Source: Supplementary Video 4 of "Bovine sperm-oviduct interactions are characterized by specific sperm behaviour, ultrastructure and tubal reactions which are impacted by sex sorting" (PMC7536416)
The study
The authors place frozen-thawed bull spermatozoa, either conventional or sex-sorted by flow cytometry, on opened pieces of oviduct from cows in diestrus, collected after slaughter. They film the living tissue to study how sperm interact with the oviduct lining, and whether the stress of sex sorting alters this.

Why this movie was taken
It is part of the basic description of sperm behaviour at the oviduct lining, and shows sex-sorted sperm in the ampulla. About 1 million sperm were co-incubated with a 1 cm piece of ampulla in HEPES buffer at 37 °C for 15 min, then filmed at 37 °C on an upright microscope with a 40x water-immersion objective. Single greyscale panel, with no fluorescent channel. The printed clock runs from 0 to 9.169 s, about 28 ms per distinct frame. Recordings were made at 0, 15, 30 and 45 min; which one this is is not stated. No scale bar is visible in the supplied frames.

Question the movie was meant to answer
How do sex-sorted sperm at the oviduct lining behave, in their position and angle to the surface and in any movement of head and tail?

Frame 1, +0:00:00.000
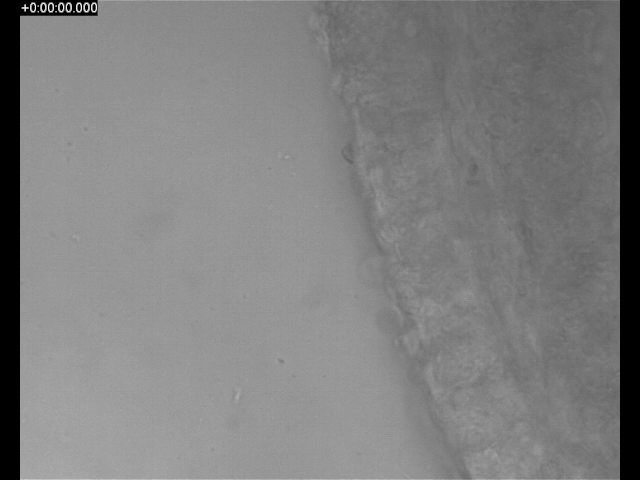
The ampulla, where fertilisation takes place, is lined by mucosal folds, and this movie looks along the side of one: a columnar epithelium of ciliated and secretory cells faces the open fluid, backed by a paler fibrous band and denser stroma, probably the connective tissue core. In living oviduct, cilia drive fluid and particles along the surface. In cattle, sperm heads bind to ciliated cells through surface proteins that recognise epithelial glycans, best known in the isthmic reservoir, while the tail keeps beating. Binding prolongs sperm survival, and release is linked to capacitation and hyperactivated, high-amplitude beating. Sex sorting exposes sperm to dye, laser, pressure and dilution, which could damage the membrane or weaken the flagellum, so the test is whether these sperm still reach, hold and work against this lining.

At the start, the epithelial border is continuous but uneven, with small apical bulges, perhaps secretory protrusions or loosening cells. A small dark-rimmed body sits against the apical surface and could be a sperm head, though no tail is resolved. In the fluid, a short bright elongated body may be a free sperm head seen edge-on, among smaller particles. One still cannot show ciliary beating, attachment or motility.

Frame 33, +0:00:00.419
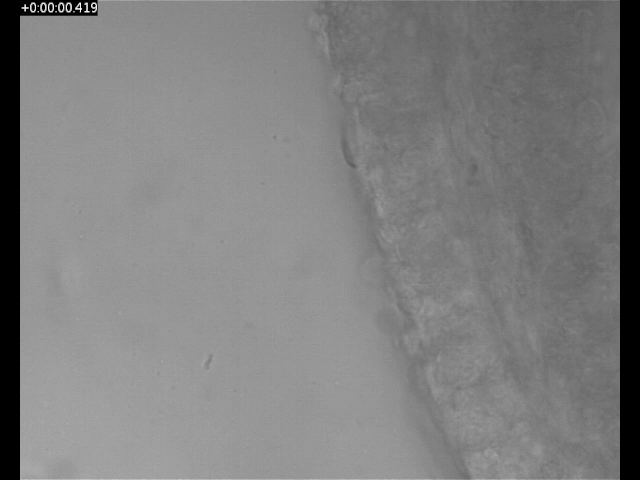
A sperm is held against the ampullary epithelium while its flagellum beats. The small body at the apical surface is its head: it switches repeatedly between a compact profile and a long, thin dark sliver, sometimes within about 50 ms, yet stays at nearly the same spot. A flat bovine head rolling about its long axis would do this as it turns between face-on and edge-on. Its tail leaves the downstream end as a thin line, bent differently at 0.179, 0.258 and 0.369 s, so the cell lies almost parallel to the epithelium with its head upstream. Flagellar torque on the held head is the likely driver. Ciliary pushing could contribute, since the nearby apical border flickers from frame to frame, as beating cilia would. Staying put does not prove molecular binding.

In the fluid, the elongated body drifts steadily along and away from the fold, matching a nearby particle in direction and speed. It is therefore probably carried by flow rather than swimming, which weakens the earlier reading of it as a free sperm head. Where the fold leaves the view upstream, another thin filament appears at 0.036, 0.209 and 0.398 s with a different bend each time, probably the beating tail of a second sperm whose head is out of view.

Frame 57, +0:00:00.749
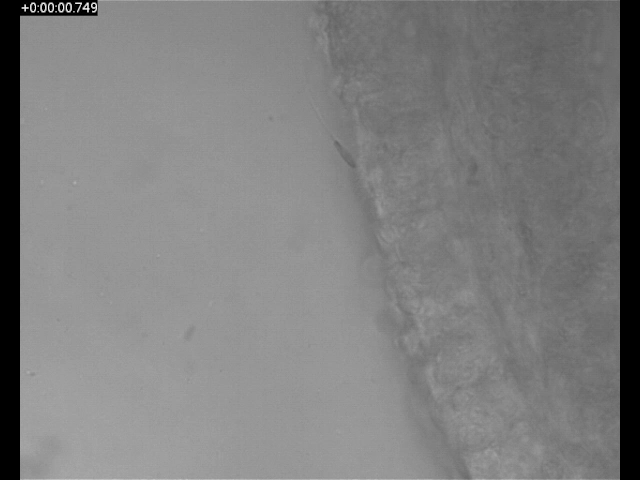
The sperm now looks tethered by the front of its head while its flagellum works from the free end. The head tip stays at nearly the same place on the apical epithelium, but the rear of the head swings. It lies along the surface at 0.419 s, tilts into the fluid by 0.638 s, returns by 0.689 s and tilts out again, roughly 20°, at 0.749 s. A thin tail continues from that rear end, hugging the epithelium at 0.529 s and projecting into the fluid at 0.749 s. This adds pivoting about an anchored tip to the rolling proposed earlier, and fits binding through the rostral head, as described for bull sperm; pushing against a surface irregularity remains possible.

Drifting particles still move steadily in the direction the tail points, so the head faces upstream. Flow could passively trail the tail, but the repeated swings suggest active beating.

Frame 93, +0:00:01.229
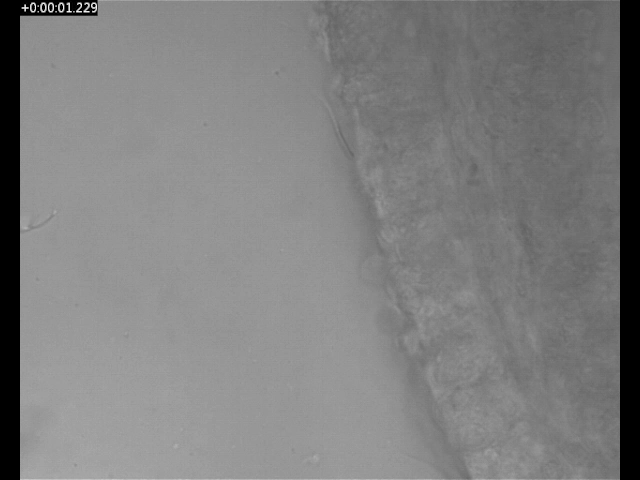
The sperm on the fold stays tethered through several more rolls, so its contact withstands continued flagellar work. The head tip barely shifts on the apical surface while the head turns from a paler, broader face at 0.829 s to a dark edge-on form that dominates from 0.989 to 1.099 s, then to a pale oval at 1.118 s and a sliver by 1.229 s. A similar dark phase ran from 0.668 to 0.799 s, so the pose seems to recur after about 0.3 s. The tail still leaves the rear, downstream end and bends differently from sample to sample. This probably reflects the flagellum's three-dimensional beat twisting the head about its anchor.

A second cell, probably a free sperm, comes into view far out in the fluid at 1.069 s. Its filament is curved, then nearly straight at 1.148 s, then curved again in the same sense by 1.229 s, and at 1.099–1.118 s its inner part is thick and about one head length long, so it may be the head. It shifts faster than the drifting particles at first, so active beating fits better than passive carriage. That supports motility in at least some sorted cells, although it shows no approach to the lining. The filament at the upstream end of the fold also keeps changing its bend.

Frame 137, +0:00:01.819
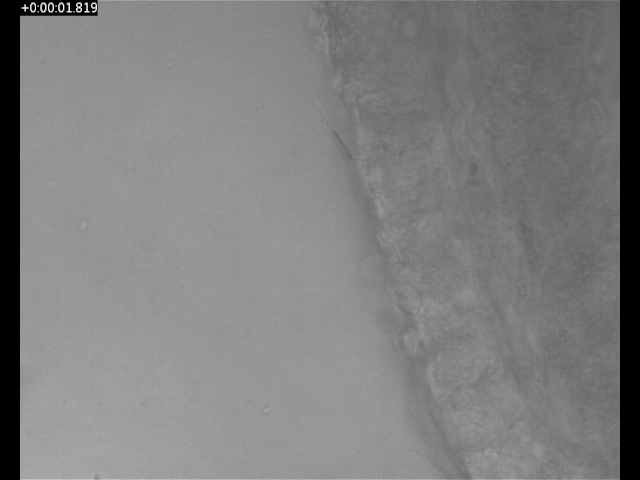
The tethered sperm keeps working against its anchor without detaching or advancing. Its head tip holds the same place on the apical epithelium while the head lies edge-on close to the surface at 1.339–1.439 s, shows its broad face at 1.529–1.609 s, then narrows again and ends as a sliver with its rear tilted into the fluid at 1.819 s. Nearby particles drift steadily throughout, so flow alone would not readily explain this alternation; flagellar torque remains the better driver, although local ciliary strokes could add to it. The contact therefore seems firm at the tip yet loose enough to let the head roll and pivot. No release or escalating hyperactivated beat is evident.

The free filament stays bent at 1.339 s, looks straighter and fainter by 1.439–1.529 s, and then leaves the view. Its net displacement is roughly with the drift, so its shape changes still suggest beating but do not demonstrate effective progression or any attempt to reach the lining.

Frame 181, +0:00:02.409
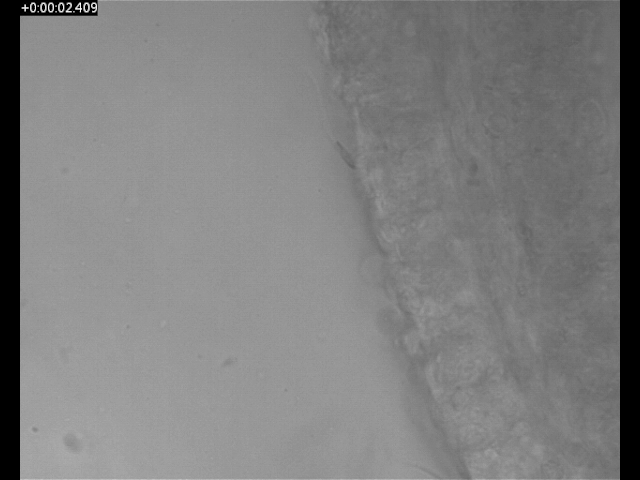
The tethered sperm keeps beating and holds its place, but its anchor gives slightly. The head tip shifts along the apical surface by roughly a quarter of a head length, moving upstream by 2.038 s, partly back by 2.199 s and upstream again by 2.409 s. It stays at the same stretch of epithelium, so this looks like play rather than migration. The tip may be pulling on flexible cilia or apical membrane; tissue or focus shifts could account for part of it.

The tail is clear. It hugs the epithelium at 2.038 s, lies straighter and farther out at 2.119 s, and curves again by 2.299 s, while the head goes from sliver to broader profile. Pale ovals at 2.169 and 2.329 s show the head briefly face-on and shortened. That coupling strengthens the case for a working flagellum, still without detachment or obvious hyperactivation.

Nearby particles drift at about three head lengths per second, tailward past the sperm, so it holds against flow. Farther upstream on the fold a fine filament sweeps repeatedly between positions near the surface and out in the fluid, for example at 2.299–2.359 and 2.409 s. It is probably the beating tail of a second sperm held there, with its head out of view.

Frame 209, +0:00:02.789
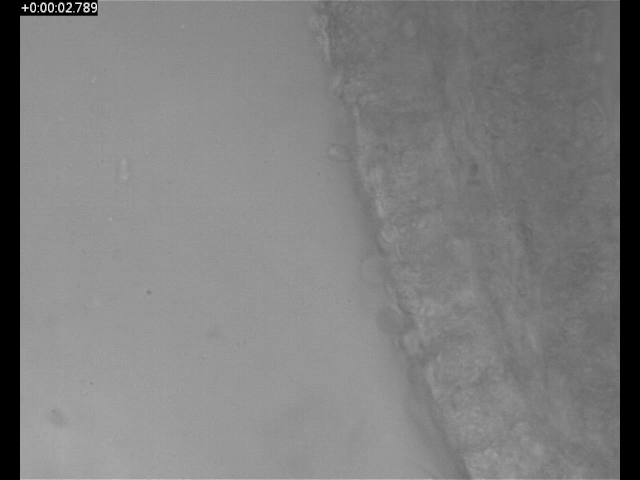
The tethered sperm keeps its hold but begins to turn out of its former alignment. The head is compact at 2.439 s, a sliver at 2.488 s, compact again at 2.518 and 2.640 s, a sliver with its tail pointing into the fluid at 2.758 s, and a pale oval at 2.789 s. By then its rear projects into the fluid at roughly 45° to the epithelium, compared with about 20° before. Such short profiles were rare in the first two seconds. Their repetition suggests that the cell's axis is swinging toward or away from the viewer as well as off the surface, and the tail now shows mainly when the head is a sliver. The tip stays close to the same apical site, so the contact probably works as a flexible swivel under flagellar torque. One wide swing does not establish hyperactivation or imminent release.

In the fluid, a pale elongated body comes into focus and drifts with the particles at similar speed. Its shape would suit a sperm head, but no tail or independent motion shows, so it is probably carried passively. The filament farther upstream still changes its bend at 2.709–2.789 s, which supports a second sperm beating there.

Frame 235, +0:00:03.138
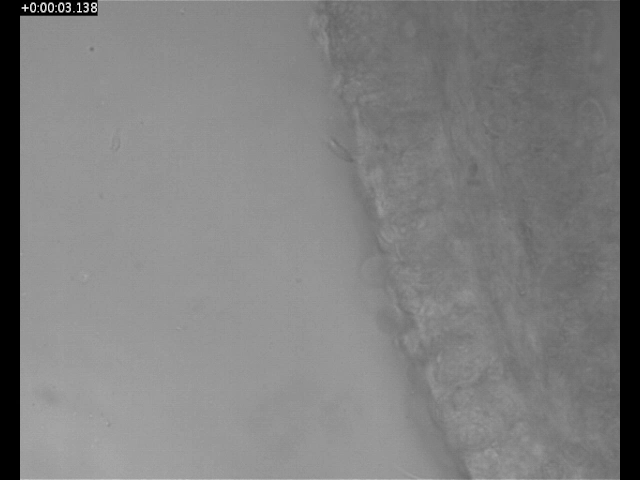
The wide outward swing is reversible, but the tethered sperm no longer settles back as it lay before. Its head is compact at 2.868–2.889 s, lies as a dark sliver with a short length of tail at 2.949 s, and then alternates between compact and sliver, with the tail last well seen at 3.032 and 3.108 s, still on the downstream side. At 3.138 s it is narrow again, about 30° off the surface. The clock bunches near 3.03 s, so the apparent speed of those turns is unsafe. The visible tail is shorter than in the first two seconds, as expected if the cell is tipping toward or away from the viewer about its contact. A flagellum beating in three dimensions is probably still the driver, and nothing shows release.

The elongated body in the fluid keeps drifting tailward, close to the speed of a nearby particle while another moves faster, so flow probably differs with depth and carries it passively. Farther upstream the second filament sweeps out and back, at about 3.03, 3.059 and 3.138 s, so a second sperm is probably beating there, although its attachment cannot be seen.

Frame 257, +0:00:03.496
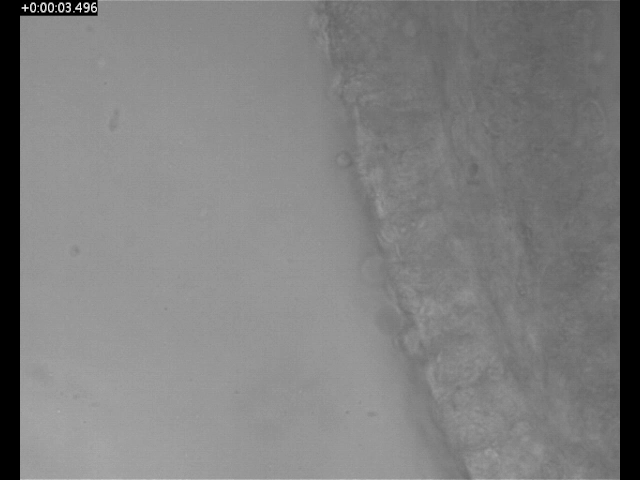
The tethered sperm is turning out of the plane of the fold's edge, so its whole axis is swinging round at the contact. The head is a tilted sliver at 3.138 s, compact by 3.219 s, narrow at 3.270–3.299 s, where a last short stub of tail points downstream, and compact again by 3.348 s. It tilts once more at 3.378 s, and by 3.496 s it is a small ring beside the same apical site, about half as long as the head lying along the surface. Foreshortening, with the head turned toward or away from the viewer, explains this better than rolling alone, and would also hide the tail. The contact therefore allows movement on several axes, with flagellar beating still the likely driver.

The elongated body in the fluid keeps drifting tailward at roughly the speed of neighbouring particles, which supports passive transport. A short dark body near the upstream part of the fold also drifts downstream from 3.189 to 3.496 s, so flow probably carries it. The second filament changes its bend beside it at 3.262–3.299 s and again at 3.399 s, a separate structure and probably another sperm's tail.

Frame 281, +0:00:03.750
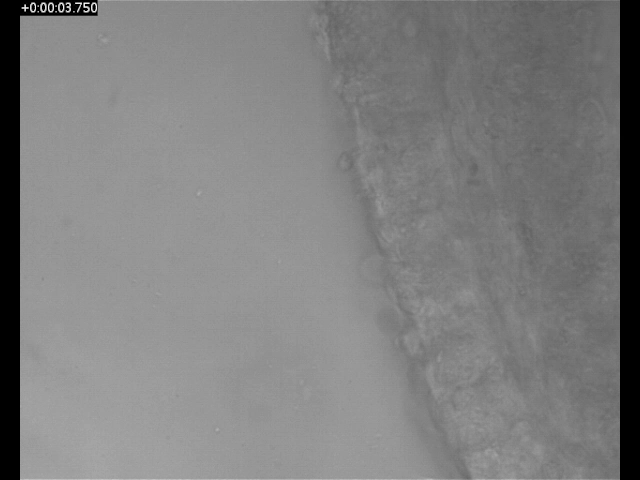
The tethered sperm stays foreshortened and keeps rolling, so its axis still points largely toward or away from the viewer. The head is compact at 3.539–3.589 s, a small dark wedge against the epithelium at 3.629 s, an oval at 3.650 s, a wedge again at 3.699 s and an oval at 3.750 s, always beside the same apical site and never as long as when it lay along the surface. The long tail that pointed downstream before is no longer seen on that side. The two wedge phases are about 0.07 s apart, faster than the 0.3 s recurrence of poses noted earlier, so small rocking is probably superimposed on the roll. The neighbouring epithelial bulges hold their shape and place, so tissue movement does not explain the turning; flagellar torque probably still does.

In the fluid, the elongated body drifts tailward and fades, probably leaving focus, with no sign of its own propulsion. The second filament farther upstream remains active, appearing with different bends at 3.569, 3.669 and 3.729–3.750 s only faintly in the last.

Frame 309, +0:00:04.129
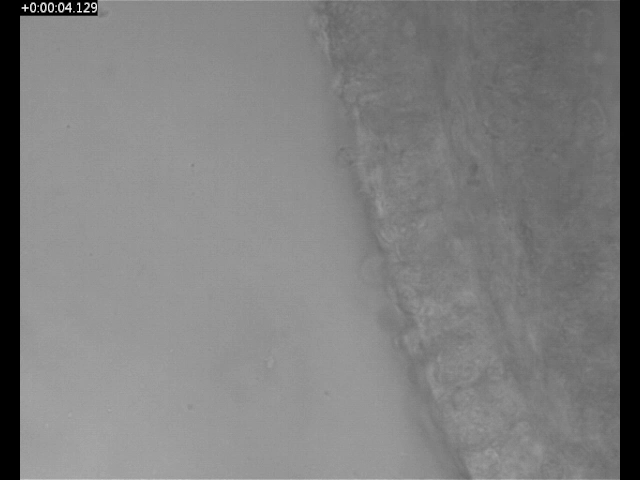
The sperm stays held at the same apical site and its axis keeps swinging round. The head is a lengthened oval at 3.809 s and 3.890 s, with a faint streak leaving its upstream end, the side opposite to where the tail lay earlier. It is small and indistinct at 3.858 s, an upright oval at 3.969–3.998 s, a ring at 4.019 s, narrower at 4.079 s and compact but faint at 4.129 s. If the streak is the flagellum, the cell is turning end for end through a position pointing at the viewer; it is too faint to be sure. The contact has outlasted all of this, and nothing indicates release or hyperactivation.

Another pale, elongated body comes into focus in the fluid and drifts downstream without turning, at a speed between those of neighbouring particles. It could be an immotile sperm or debris; flow carries it past the fold. The rounded apical bulges upstream of the sperm keep their shape and place, so tissue movement does not explain the head's turning. At the upstream end of the fold the second filament swings between several bends, for example at 3.969, 4.019 and 4.079 s, so a second flagellum is working there.

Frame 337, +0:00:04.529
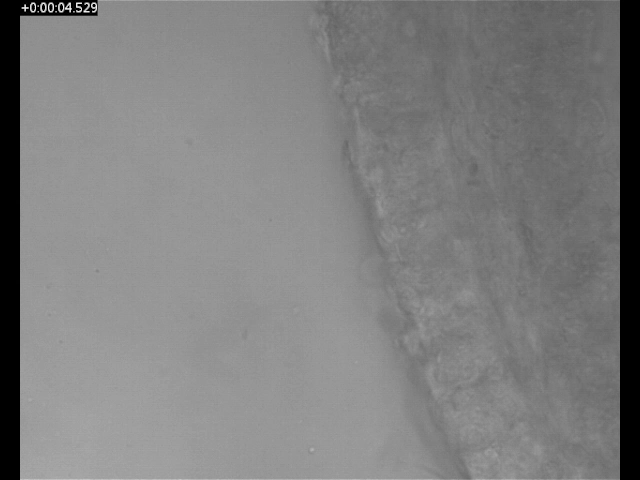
The sperm completes an about-turn without leaving its site: its tail now leaves the upstream end of the head, where the tip had been held earlier. From a compact, faint profile at 4.129 s the head lengthens along the apical surface by 4.179 s and lies as a narrow oval, nearly parallel to the epithelium, at 4.319 and 4.438 s. In the longest poses, at 4.438 and 4.499 s, a short line continues from its upstream end. The head thus faces downstream, with the flow, having faced against it before. In other work, head-tethered human sperm rotate around their tethering point as the beat becomes asymmetric (PMC5680276), and a similar torque may have turned this cell; cilia pushing the head are an alternative. A compact profile between the long ones shows that rolling continues; several clock readings bunch near 4.45 s, so the speed of that turn cannot be judged.

In the fluid, the pale elongated body fades while drifting downstream, and a nearby particle travels at roughly half its speed, so flow that differs with depth probably carries both. The second filament still sweeps across the upstream end of the fold.

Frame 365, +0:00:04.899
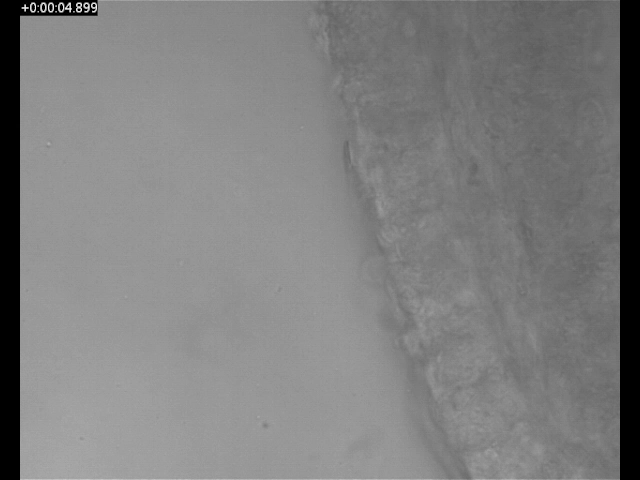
The reversed sperm keeps its hold and beats in its new orientation. Its tail is now plain, running from the upstream end of the head close along the epithelium at 4.610 s, and its base shows again at 4.689 and 4.769–4.789 s. Between these poses the head becomes shorter and rounder, at 4.578, 4.659, 4.739 and 4.830 s, and it is a dark sliver at 4.899 s. The short and long poses alternate several times within one 0.3 s roll cycle, as expected if a faster flagellar beat rocks a head that also rolls. The sampling, about 37 images per second, could disguise still faster beating. The head stays close to the surface throughout, without a wide swing or release.

Where the fold leaves the view upstream, the second filament appears as an arc at 4.548–4.610 s and 4.830 s, while a blurred elongated body nearby drifts away from the epithelium at roughly the pace of neighbouring particles. The body is probably carried by flow; the filament is probably another sperm's beating tail.

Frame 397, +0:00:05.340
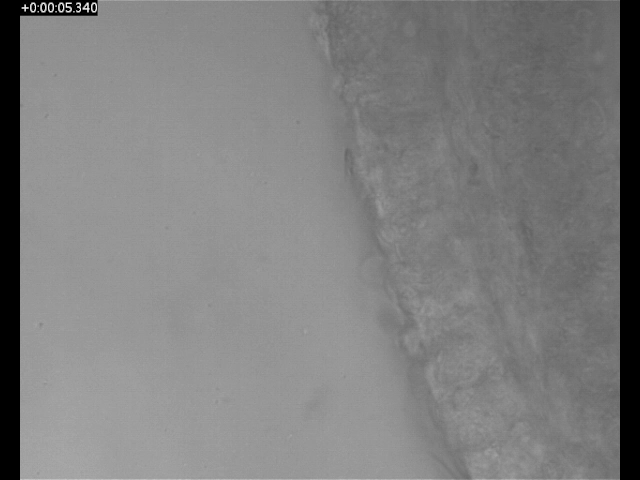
The tethered sperm stays near its apical site and keeps rolling at the same pace. The head goes from a sliver at 4.899 s to a long profile with its tail base at the upstream end at 4.979 s, is compact at 5.009–5.039 s and again at 5.119–5.139 s, narrows at 5.198 s and is long once more, with the tail visible, at 5.330 s. The long, tail-out pose thus returns after roughly 0.33 s, close to the recurrence seen before the about-turn. Reversing the cell therefore did not change how often its flagellum turns the head, and there is no release.

Farther upstream, the second filament projects from the fold into the fluid at 5.058 s and lies differently at 5.249 and 5.340 s. This supports a second sperm held there with a working flagellum, though no head shows. The blurred body leaves the fold at roughly the pace of a nearby particle, so it is probably carried by flow and unconnected to that filament.

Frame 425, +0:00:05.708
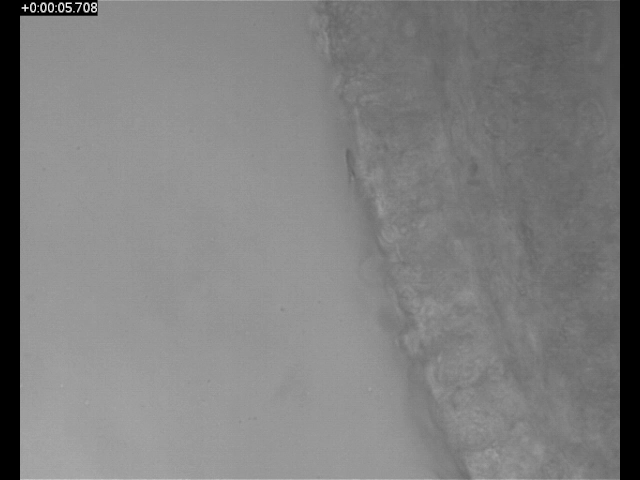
The tethered sperm keeps its hold on the ampullary epithelium and rolls as regularly as before, close to the surface and without wide swings. Its head is long at 5.359 s, compact at 5.409 s, long with the tail standing clear of the upstream end at 5.468–5.489 s and again at 5.549–5.569 s, compact at 5.599–5.629 s and a dark edge-on sliver at 5.697–5.708 s. The tail lies along the epithelium, pointing against the drift, so flow is not simply trailing it; either beating or contact with the surface keeps it there. Nothing suggests weakening contact.

The blurred body in the fluid drifts away from the fold and downstream, about one head length over the interval, without visible beating, which again fits passive carriage. The second filament at the upstream end of the fold sweeps through clear bends at 5.359, 5.438–5.468 and 5.629–5.649 s, so another flagellum is beating there although its head stays out of view.

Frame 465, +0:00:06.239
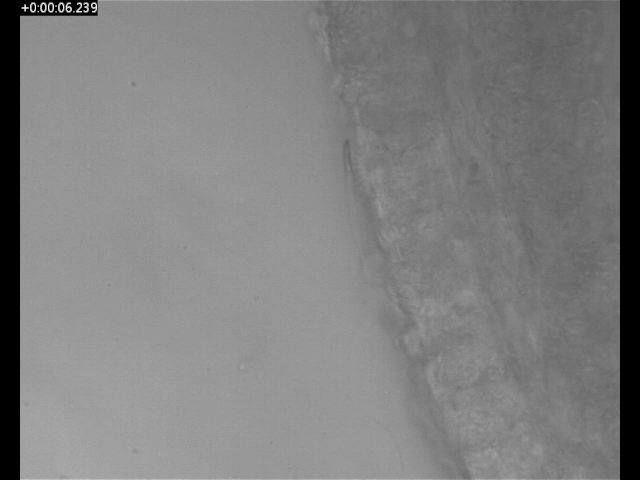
The tethered sperm keeps its grip and shows its flagellum at greatest length so far in its new orientation. The head is long with the tail base visible at 5.869 and 5.980 s and compact in between. At 6.188–6.239 s the tail runs from its upstream end as a fine, nearly straight line beside the epithelium for about three head lengths, reaching the rounded apical bulge. The line stays joined to the head and appears in step with its roll, so it belongs to this sperm. The head, facing downstream, shifts by up to a quarter of its length, so the anchor has slack rather than failing or creeping forward. Uneven clock readings near 6.15 s make fast timing there unsafe.

At the upstream end of the fold the second filament is again seen with different bends at 6.158–6.239 s. The blurred body in the fluid moves with the neighbouring particles, at roughly two to three head lengths per second, again fitting passive carriage.

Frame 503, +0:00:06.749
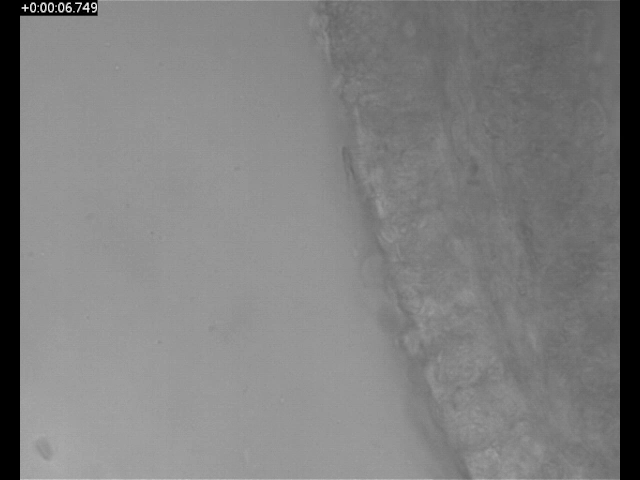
The tethered sperm goes on rolling at an unchanged pace, and its hold on the ampullary epithelium outlasts this too. From the dark sliver at 6.239 s its head is long with the tail base visible at 6.299–6.319 s, compact at 6.379 s, long at 6.428 s, short at 6.489–6.509 s, long again at 6.539–6.568 s, compact at 6.668–6.699 s and narrow at 6.749 s. The darkest tail-out pose recurs after about 0.3 s, with shorter rocking between. The head recovers its small shift along the surface, as expected of slack around a fixed site. The tail lies upstream of the head throughout, and flagellar torque remains the likely driver.

The arc around the rounded apical bulge is the bulge's own edge, which the tail reaches but does not form. The second filament still beats at the upstream end of the fold.

A larger oval body enters the fluid and drifts at a nearby particle's speed, without a tail or visible beating: an immotile sperm, shed cell or debris, carried passively.

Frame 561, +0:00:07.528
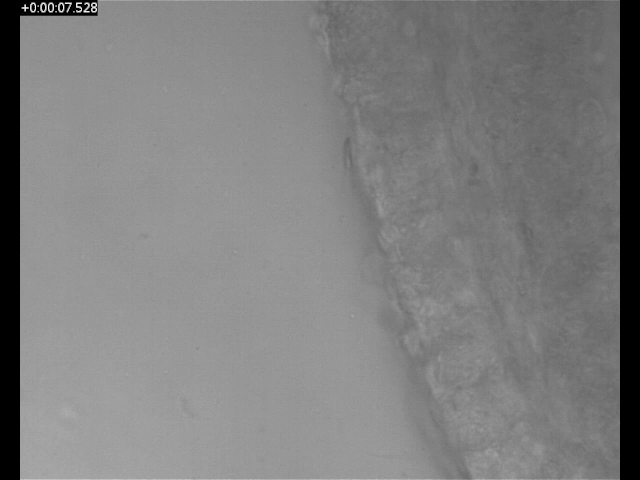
The tethered sperm keeps its hold on the ampullary epithelium and rolls steadily with its tail upstream. The tail extends from the head along the epithelium at 6.829, 6.969 and 7.048 s and again at 7.239–7.258 and 7.449 s, while the head is compact at 6.999–7.018 s and 7.398 s and an edge-on dark sliver at 7.179–7.209 s. It ends as a narrow oval at 7.528 s, within the slack of its contact. The line is joined to the head in each of these poses, so the head faces downstream and does not keep the upstream alignment it had at first. In microfluidic channels free bull sperm turn against flow (PMC4031982); this held cell shows that local forces at the lining can set another direction.

The second filament still bends at the upstream end of the fold, clearly at 6.969 and 7.048 s. In the fluid, an irregular elongated body drifts at roughly two to three head lengths per second without bending, so flow probably carries debris or an immotile sperm.

